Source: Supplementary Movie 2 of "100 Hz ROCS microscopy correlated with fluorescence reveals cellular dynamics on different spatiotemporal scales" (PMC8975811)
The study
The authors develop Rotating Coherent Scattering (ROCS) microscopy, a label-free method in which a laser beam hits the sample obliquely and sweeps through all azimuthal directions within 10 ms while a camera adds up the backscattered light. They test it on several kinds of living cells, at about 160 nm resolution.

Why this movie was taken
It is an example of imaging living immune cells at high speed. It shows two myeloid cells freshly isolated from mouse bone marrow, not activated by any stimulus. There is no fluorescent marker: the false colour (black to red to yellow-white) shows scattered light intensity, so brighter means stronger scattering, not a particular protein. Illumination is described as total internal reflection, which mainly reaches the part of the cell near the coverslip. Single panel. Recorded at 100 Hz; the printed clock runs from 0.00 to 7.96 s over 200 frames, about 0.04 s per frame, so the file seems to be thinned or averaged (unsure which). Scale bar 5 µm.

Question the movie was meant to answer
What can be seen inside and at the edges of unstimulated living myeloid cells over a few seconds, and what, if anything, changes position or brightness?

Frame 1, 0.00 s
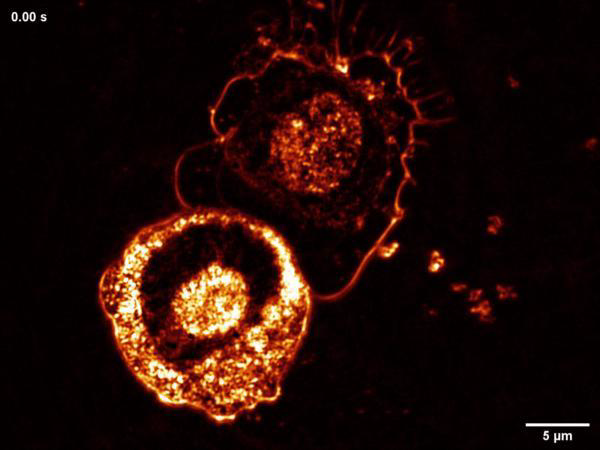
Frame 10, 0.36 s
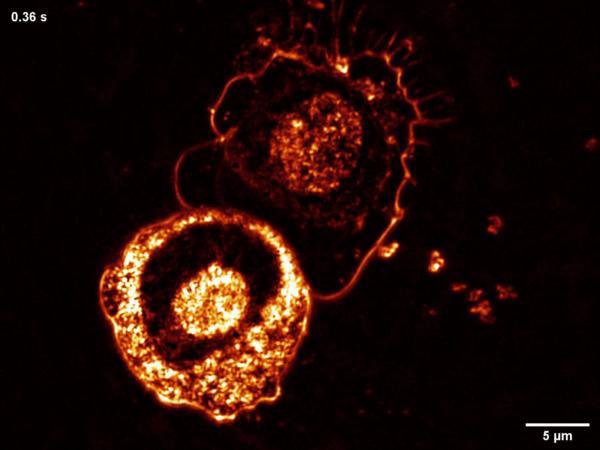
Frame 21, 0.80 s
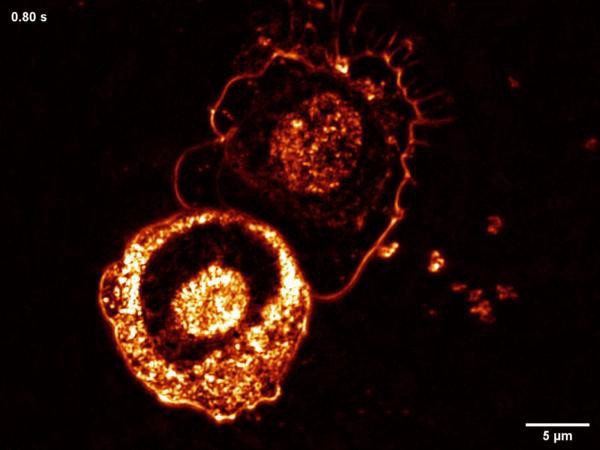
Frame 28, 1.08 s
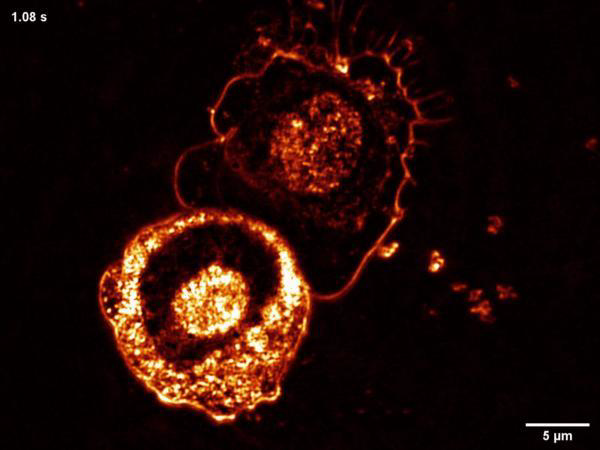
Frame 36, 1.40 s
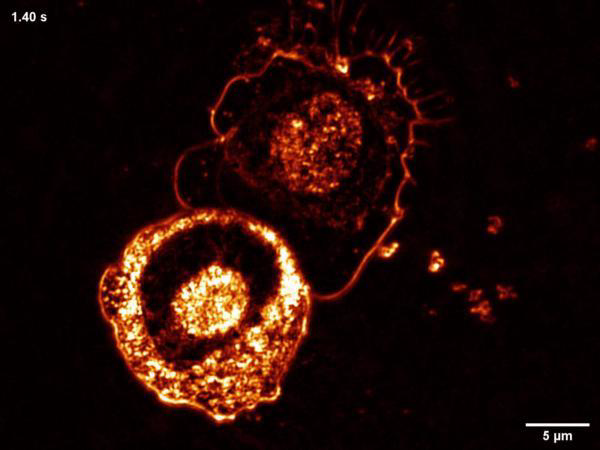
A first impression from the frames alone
Both cells have a nearly frozen speckled disc within a dim zone, which questions the ring-nucleus reading. Seen: the upper cell's central disc has a fixed speckle, and the lower cell's core also keeps its pattern (over 80% from first to last frame) within a dark zone. The two cells otherwise look very different, one granule-packed and one spread. Inference: if the shared still disc is the nucleus, the lower cell's dark zone is not a ring nucleus but a granule-free, organelle-poor or lifted zone around it. A second alternative is that the disc is a patch of ventral membrane pressed against the glass, whose speckle would also be still. The frames do not decide, but the common layout is evidence the ring-nucleus idea alone does not explain.

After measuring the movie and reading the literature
Bright still cores probably sit inside dark nuclei
Two immune cells each show a bright central patch whose texture barely changes for 8 seconds, but the shapes seen in a second movie favour reading the dark zone of the lower cell as its ring-shaped or lobed nucleus, as the authors do, with the bright patch lying in its hole; no DNA stain was used, so this is not proven.

No DNA stain, z-section or membrane-distance measurement exists for these cells, so the identity of every zone below is inferred.

The pattern is real in both cells of the movie. Over 7.6 s the upper disc keeps a correlation of 0.96 and the lower core 0.79, while the granular rim keeps 0.31-0.64 and a side bleb 0.05; drift, repeated frames and saturation do not explain it. But the discs differ: 3% of the pattern is lost in the upper and 28% in the lower, against 0.4-1.5% for stuck debris. Stillness is also shared by the dark zone (0.82-0.88), the upper lamella (0.89) and an outer bright patch (0.86). It marks no one structure.

The first reader proposed that the still disc is the nucleus and the dark zone is not. Movie 3 offers six cells with the same plan. Their dark zones are visibly lobed, notched or hooked in several cells, as expected of a neutrophil nucleus and not of a clearing round a ball. A paired test at 7 s, with chance removed, found the dark zone stiller than the core in 6 of 6 cells, by a small margin in one; four cores were near chance and two kept some pattern. This agrees with a solid nucleus round fluid cytoplasm but is not decisive. Dark windows are faint, empty background keeps 0.47-0.61 under the same search, and the cells moved too little to exclude stationary stray light. In the lower cell of the main movie, a bright path joins core to outer granules, so its dark zone may be a horseshoe.

The source says the lobed nuclei are visible and sets EM beside these snapshots in Fig. 2a. Ring nuclei are frequent in mouse neutrophils. I put a dark nucleus with cytoplasm in its hole at about 72% for this cell.

Against a wider claim: the stillness of the lower core does not repeat. In Movie 3 the core was stiller than the rim in 2 of 6 cells and less still in 4 of 6. Why this one core is quiet is untested; contact with the glass or dense packing are possible.

The upper disc remains undecided between membrane near the glass and the nucleus. TIR depth of 0.2-0.3 um and reported millisecond chromatin fluctuation (another method) lean slightly to the former. As its identity is unknown, its resemblance is weak evidence about the lower cell. A live DNA dye would settle both. The result is mostly what the paper already says.

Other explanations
(1) Lower core is a round nucleus in a granule-free or lifted zone, about 15%. For: round, central, quiet. Against: lobed dark zones in sister cells; Movie 3 cores near chance at 7 s in 4 of 6 cells (excess 0.00-0.04), the other two 0.10 and 0.17; bright path to the outer granules. (2) Core is membrane or cortex against the glass, as a full alternative, about 13%. For: TIR reaches 0.2-0.3 um; core quiet and bright. Against: Movie 3 cores rearrange within seconds. It can also coexist with a ring nucleus above. (3) Upper disc is the nucleus, about 40%. For: round, central, 7.7 um. Against: chromatin scattering is reported to fluctuate in milliseconds, but method and depth differ, so this is weak. (4) Frozen frames, drift or saturation: excluded for the discs.

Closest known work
Nearest: PMC8975811 (source, opened), which reads nuclei in these images without measuring cores. PMC1310526 (opened): mouse neutrophils frequently have ring-shaped nuclei; same nuclear form, fixed cells, no dynamics. PMC6288403 (passages opened): review of neutrophil nuclear shape. PMC4964612 (passages opened): ROCS on J774; areas of even refractive index stay dark, consistent with a dark nucleus. PMC10081331 (opened): confocal iSCAT images the basal nuclear envelope. PMC11196589 (opened): chromatin scattering fluctuates in milliseconds. Left as new: only the numbers for stillness in two cells, without an established meaning.

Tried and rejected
Speckle size: same everywhere. Stillness as a nuclear marker: rejected, since dark zone, upper lamella, an outer bright patch (0.86) and debris are also still, as is one Movie 3 rim (0.74). Dark zone stiller than rim: 5 of 6 Movie 3 cells, reversed in cell 2. Brightness path core to rim in Movie 3: no dip below the rim point in cells 1 and 3, clear dips in cells 2, 4 and 5 (cell 6 not tested). Lower-core segmentation leaked into the rim, so not used. Uncorrected Movie 3 correlation is confounded by motion. Co-movement test for stray light: inconclusive. J774, MK6 and mast cells gave no positive control for a known nucleus. One TIRF/interference-reflection search found nothing on point.

